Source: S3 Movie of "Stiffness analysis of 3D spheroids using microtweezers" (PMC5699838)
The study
The authors build microtweezers with two flexible, replaceable cantilever tips that close like chopsticks, and use them to squeeze spheroids (ball-like clusters of cultured cells) and measure their stiffness. They compare spheroids from three human breast cell lines: BT474 and T47D (cancerous) and MCF10A (normal epithelial).

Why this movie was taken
It is the T47D example. The spheroid was grown from about 900 cells in an agarose-coated well and tested at day 5; T47D spheroids averaged about 200 µm across. It sits in liquid medium between two SU8 polymer cantilevers (each 1600 µm long, 100 µm wide, 15 µm thick). One arm is driven by a piezo actuator in 18 small steps of roughly 4 µm; the other arm is fixed. Single-panel optical microscope view, no fluorescent marker. Boxes are added by tracking software: green marks a cantilever tip position with the sample present, red the tip position at the same step in a control run without a sample. Steps were about 1 s apart; no clock or scale bar is shown.

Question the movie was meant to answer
How do the spheroid and the cantilever tips respond as the tweezers close step by step?

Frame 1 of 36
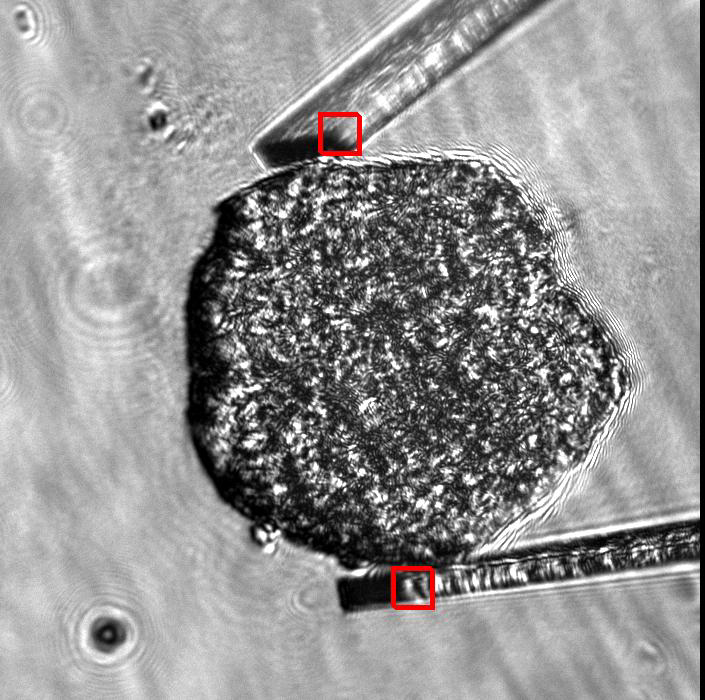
The system is a living T47D spheroid, several hundred or more breast cancer cells held together as one small tissue, resting between two flexible polymer arms. T47D cells are luminal epithelial cells that display E-cadherin at their surface (PMC3790762), so in agarose-coated wells, where they cannot grip the substrate, they stick to each other instead. Resistance to squeezing should come from each cell's actomyosin cortex and keratin network, from the junctions linking neighbours, and from any matrix and fluid between them. One arm will advance in small steps. A stiff spheroid would pass that push on and bend the arms away from their sample-free paths, whereas a soft one would flatten and let them close.

The spheroid now appears to be at or very near first contact, with both tips against opposite margins and thin bright seams of fluid still visible beside them. The control-run markers coincide with the tips, but this is probably just the shared starting position of the two runs, so it says little about load. The cell mass is cohesive and sharply bounded, and so thick with light-scattering cells that single cells cannot be resolved. It is not a perfect sphere: one flank bulges out between the arms, probably from uneven aggregation or growth, although handling could contribute. The margin under the oblique arm is rather flat, but without an earlier view I cannot tell whether contact caused this.

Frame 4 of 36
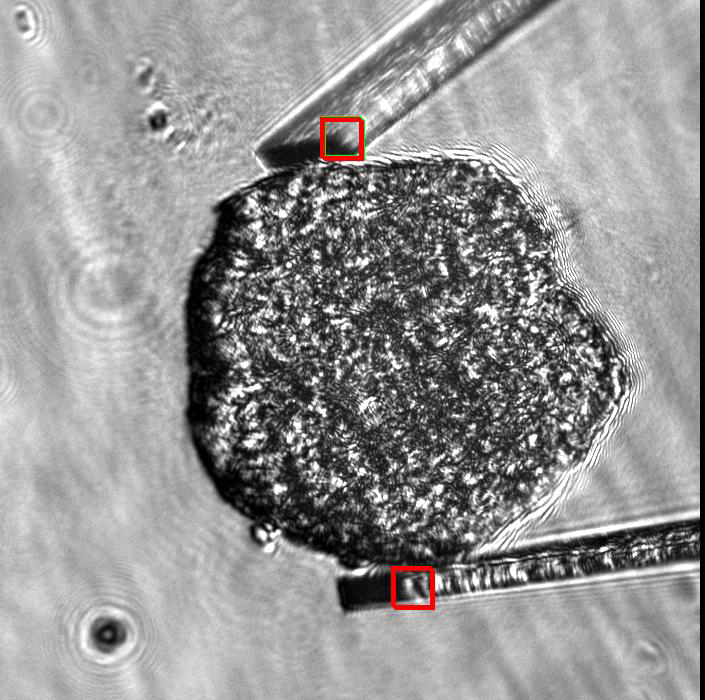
The spheroid is not yet pushing back measurably. The oblique arm, which these frames show to be the driven one, has edged inward by about one percent of the spheroid's width. Its tip marker now sits very slightly short of the control-run position, but this offset is at the limit of tracking and no response in the tissue matches it.

The cell mass keeps its shape: the flank bulge, the far margin and the internal speckle pattern hold their arrangement, with no internal shortening, and the fixed arm remains on its sample-free position. The spheroid is therefore neither rolling nor being pushed across the gap. Part of the bright seam at the driven tip remains, so the small advance was probably spent closing a thin fluid gap, perhaps with a slight dent in the surface cells' cortices, and too little force reaches the far side to bend the fixed arm visibly. Active cytoskeletal remodelling is unlikely to contribute much within seconds.

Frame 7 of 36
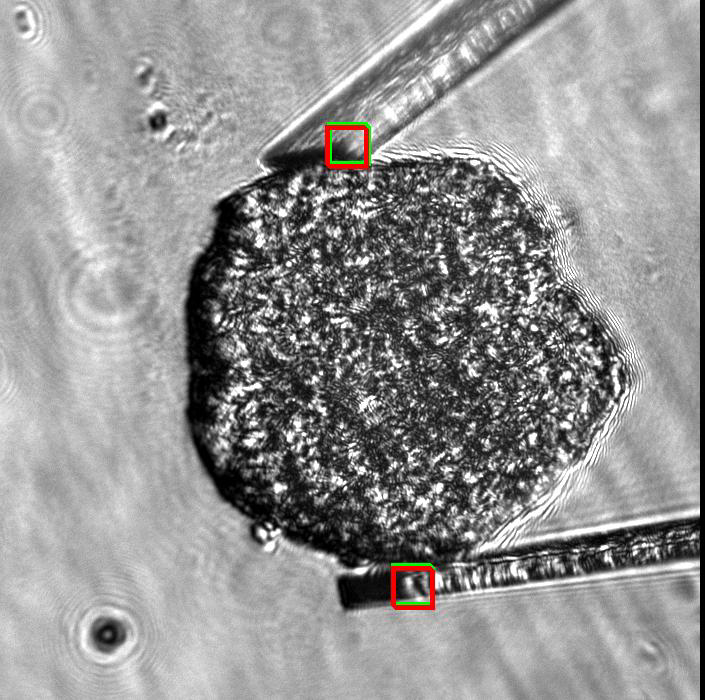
The spheroid is still riding along with the tweezers rather than measurably resisting them. The driven tip has moved inward by a little over one percent of the spheroid's width and its marker now trails the control position by nearly one percent. The fixed arm's marker, however, is displaced from its own control by about the same amount in the same direction, inward. The gap between the tips is therefore no wider than without a sample, whereas a resisting tissue would hold the tips apart. A shared drift of the tweezers between the two runs is the simplest explanation for both offsets.

The cells move with that drift: bright landmarks throughout the mass creep together, by less than half a percent of the spheroid's width, toward the advancing tip and alongside the fixed arm, with no internal shortening. The spheroid is probably resting on the fixed arm, or lightly adhering to it, and is carried by it.

The bright seam between driven tip and cells has disappeared, supporting the earlier idea that the first steps close a thin fluid gap. Surface cells may be dented slightly, too softly to register deeper in. The tip also shifts sideways without taking the cells with it, so it has little grip on them yet.

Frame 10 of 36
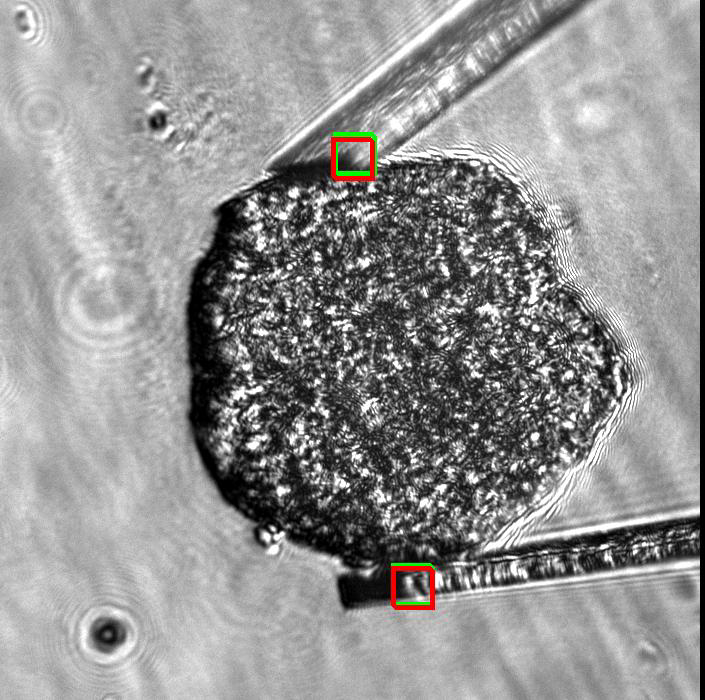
The spheroid now begins to be pushed. Until about frame 8 it crept slightly toward the driven tip. At frame 9 it abruptly reverses, and the whole mass starts moving toward the fixed arm and toward the arms' bases while turning by a little over half a degree. This sharp onset probably marks the step at which the driven tip engages the tissue firmly.

The tip advances by about 2 percent of the spheroid's width, nearly as far as in the control run, and bright landmarks inside follow it by only about a fifth to a third. Their shift toward the bases is at least as large as their shift toward the fixed arm, and the small cell or cluster attached to the far flank moves with them. The interior shortens by only about 0.1 percent, so neighbouring cells, probably coupled by E-cadherin junctions and their cytoskeletons, move nearly as one rigid body. Most of the advance is lost near the contact, where the tip overlaps the surface layer and surface cells may be squashing and losing fluid from between them.

The tip's lag behind the control path grows a little while the fixed arm barely moves, so the tissue is holding the tips apart by at most about half a percent of its width. Resistance is only just emerging.

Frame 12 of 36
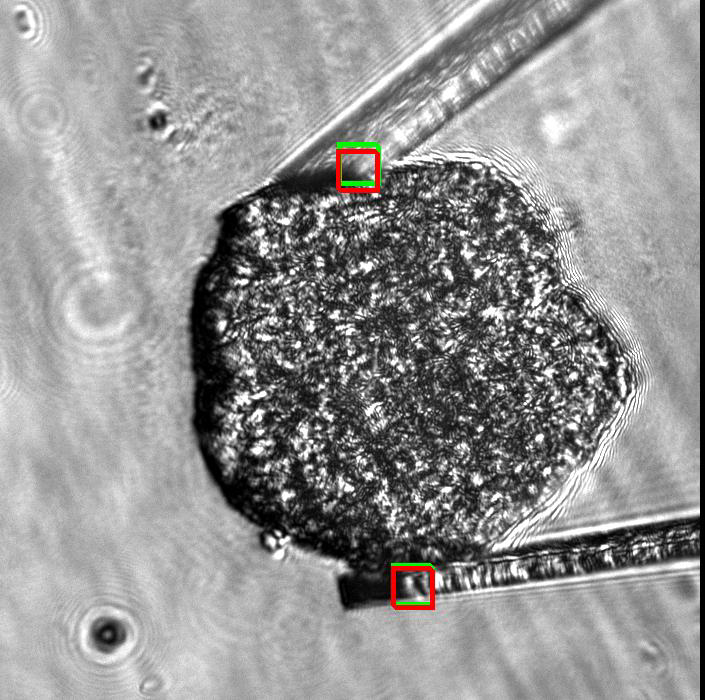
The spheroid is being rolled along as well as indented. Both flanks, the attached cell or cluster and bright landmarks inside all continue to shift toward the arms' bases, and the mass turns by roughly another half degree. Cells near the fixed arm move farther that way than cells just under the driven tip, the opposite of what a tip dragging the surface by grip would produce. The push itself probably explains the motion: the oblique arm's face points partly toward the bases and presses off-centre, so it rolls or slides the tissue along the fixed arm, which stays still. Because both flanks move the same way, there is no measurable widening.

The tip also presses inward by another 2 to 3 percent of the spheroid's width, and landmarks follow only partway. Cells beneath it must be flattening or yielding: the margin there sinks while the neighbouring shoulder drops less. The interior has begun to shorten, by about 0.4 percent over this interval. The tip's lag behind the control path hardly grows, so resistance rises little. The cell mass probably settles more closely against the fixed arm, absorbing motion before much force can build.

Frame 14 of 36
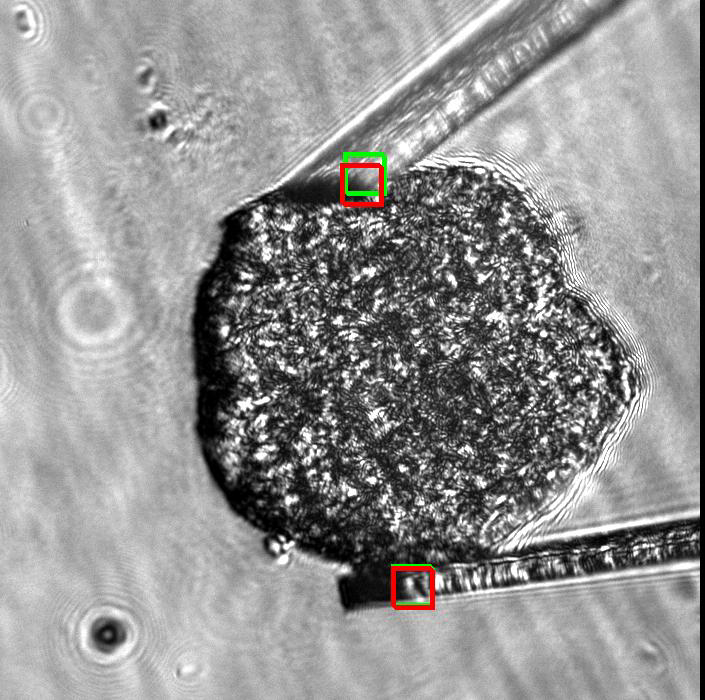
The spheroid is now pushing back more strongly, after the near-plateau in resistance at frame 12. The driven tip presses in by another 2 to 3 percent of the spheroid's width, but the control path advances further, so the tip's lag grows by about half or more, building over both steps. The fixed arm also begins to move outward, by about a quarter of a percent of the spheroid's width, which halves its earlier inward offset. Both tips are now yielding away from the tissue, the first sign that load is crossing it.

The cells under the tip are still sinking, while the adjoining shoulder drops less, so the dent deepens. Landmarks deeper inside move the same way by about 40 percent of the tip's advance, less near the fixed arm, and the interior shortens by a further 0.7 percent. Tissue on the far side is probably also being compressed or still settling into contact. As slack is used up, cortices, junctions and trapped fluid probably carry more load.

The spheroid also keeps drifting toward the arms' bases, with both flanks shifting together, but its turning has slowed. Widening in the image plane is only about 0.3 percent, close to the limit of measurement, and bulging out of that plane would be missed.

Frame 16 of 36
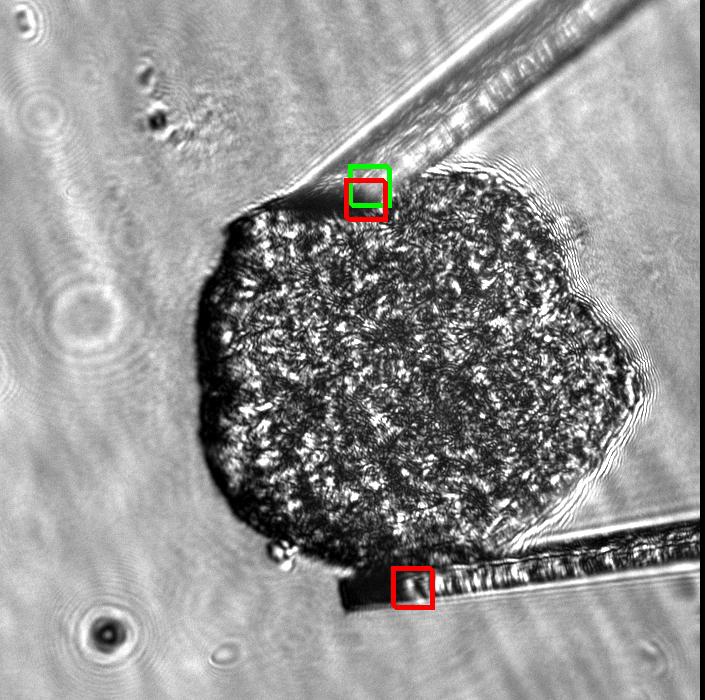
The spheroid is carrying the push across its thickness to the fixed arm. That arm's tip continues outward, by about a third of a percent of the spheroid's width, cancelling its inward offset and bringing it onto its control position. The movement is small but steady from step to step and follows the same direction as the previous interval, so it is unlikely to be tracking noise.

The driven tip presses in by nearly 3 percent of the spheroid's width, and its lag behind the control path grows by roughly a quarter or more. Together the two tips are now about 3 percent of the spheroid's width farther apart than without the sample. Interior landmarks move about 40 percent as far as the tip and the attached cell about half as far, both well beyond the fixed arm's shift, so cells on both sides are probably being compressed, although some settling against the fixed arm could contribute.

With less slack left, cortices, junctions and trapped fluid probably share the load. The dent deepens and the interior shortens by about another 1 percent while widening by about half as much, as tissue that keeps most of its volume would. The mass still drifts toward the arms' bases but has almost stopped turning.

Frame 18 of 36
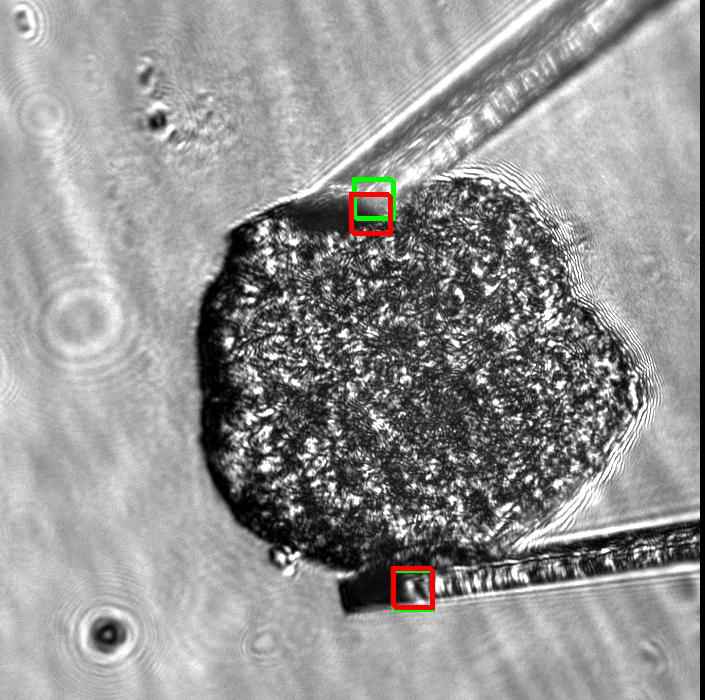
The spheroid is passing slightly more load to the fixed arm. That arm's tip now sits just outward of its control position, continuing the outward movement of the previous steps. The displacement is still well under one percent of the spheroid's width, so its exact size is uncertain.

At the driven contact, the tissue yields to almost the whole push: the tip advances by about 3 percent of the spheroid's width and its lag barely grows. Because the fixed tip is giving way at the same time, the two tips are nevertheless held farther apart than before, by nearly 4 percent of the spheroid's width relative to the sample-free run. Resistance is therefore still rising. The cells probably spread part of the load by flattening, slipping slightly at junctions and losing fluid between them, although sliding at the tip is possible.

Displacement fades across the tissue. Landmarks nearer the driven arm and the adjoining shoulder move roughly half as far as the tip, those in the middle and the attached cell about 40 percent, and those near the fixed arm about a quarter to a third. This gradient indicates compression through the cell mass, strongest beneath the deepening dent. The interior shortens by about another 1 percent and widens by about half as much. The flank facing the arms' bases shifts slightly more than the far flank, so the widening adds to the continuing drift.

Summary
The T47D spheroid acts as a soft, cohesive tissue. Cell cortices, keratin networks, junctions and trapped fluid probably share the load, though no marker shows their separate roles. At frame 1 the arms are at or near first contact. Through frames 4 and 7 the spheroid shows no measurable resistance: both tips are offset from their sample-free positions in the same direction, and the cells creep along with the fixed arm. At frame 9 the spheroid abruptly starts moving toward the fixed arm and the arms' bases and begins to turn, so the driven tip has probably engaged. By frame 12 the surface is dented and the interior starts to shorten. From frames 12 to 18 resistance rises steadily and the fixed tip moves outward, so load probably crosses the tissue.

By frame 18 the driven tip has advanced about 15% of the spheroid's width and lags by about 3%; the gap between tips has narrowed by about 14%, and the tips are held nearly 4% farther apart than without the sample. Frames 1 to 18 show the whole 18-position closure, about 17 s at 1 s per step. Frames 19 to 36 repeat exactly the same images, so they are neither a second loading nor a release.

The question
The spheroid yields to most of each push. It dents under the driven tip, settles against the fixed arm, shifts toward the arms' bases, turns by nearly 2° and compresses with a displacement gradient across its thickness (frames 9 to 18). The clearest sign of resistance is the excess separation of the two tips: none detectable at frame 7, at most about half a percent of spheroid width at frame 10, about 2% at frame 14, 3% at frame 16 and nearly 4% at frame 18. The driven tip's lag alone overstates early resistance, because the fixed tip is then offset the same way. The fixed tip turns outward between frames 12 and 14 and ends just beyond its control position, so its response is weak but steady. Stiffness cannot be read from the images without arm calibration, and no hold or release is shown. Nor does this one spheroid allow comparison between cell lines.

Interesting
1. Only part of the 14% closure compresses the spheroid's interior. Landmarks inside show about 3% shortening and 1.5% widening at frame 18; the rest is taken up mainly by the dent and by settling against the fixed arm. Widening at about half the shortening is what tissue of nearly constant volume would do if it spread equally out of the image plane, so the movie gives no need to invoke fluid loss, though it cannot exclude it. Side-view or light-sheet imaging with a dye in the extracellular fluid would test this.

2. Resistance appears late and then grows with each step (frames 10 to 18). The contact area may be increasing, slack at the fixed arm running out, or the cell network stiffening as it is strained. Confidence in the late onset is good; the cause is not known. Repeated loading with labelled membranes, with and without E-cadherin blocking or actomyosin inhibition, would help.

3. The spheroid rolls and slides toward the arms' bases once engaged. During the main turn (frames 10 to 12) cells near the fixed arm move farther than those under the driven tip, and before engagement the tip moved sideways without carrying them. An oblique, off-centre push therefore explains the motion better than adhesion to the tip. Repeating with parallel faces, or retracting the arm and watching for cells that follow it, would tell.

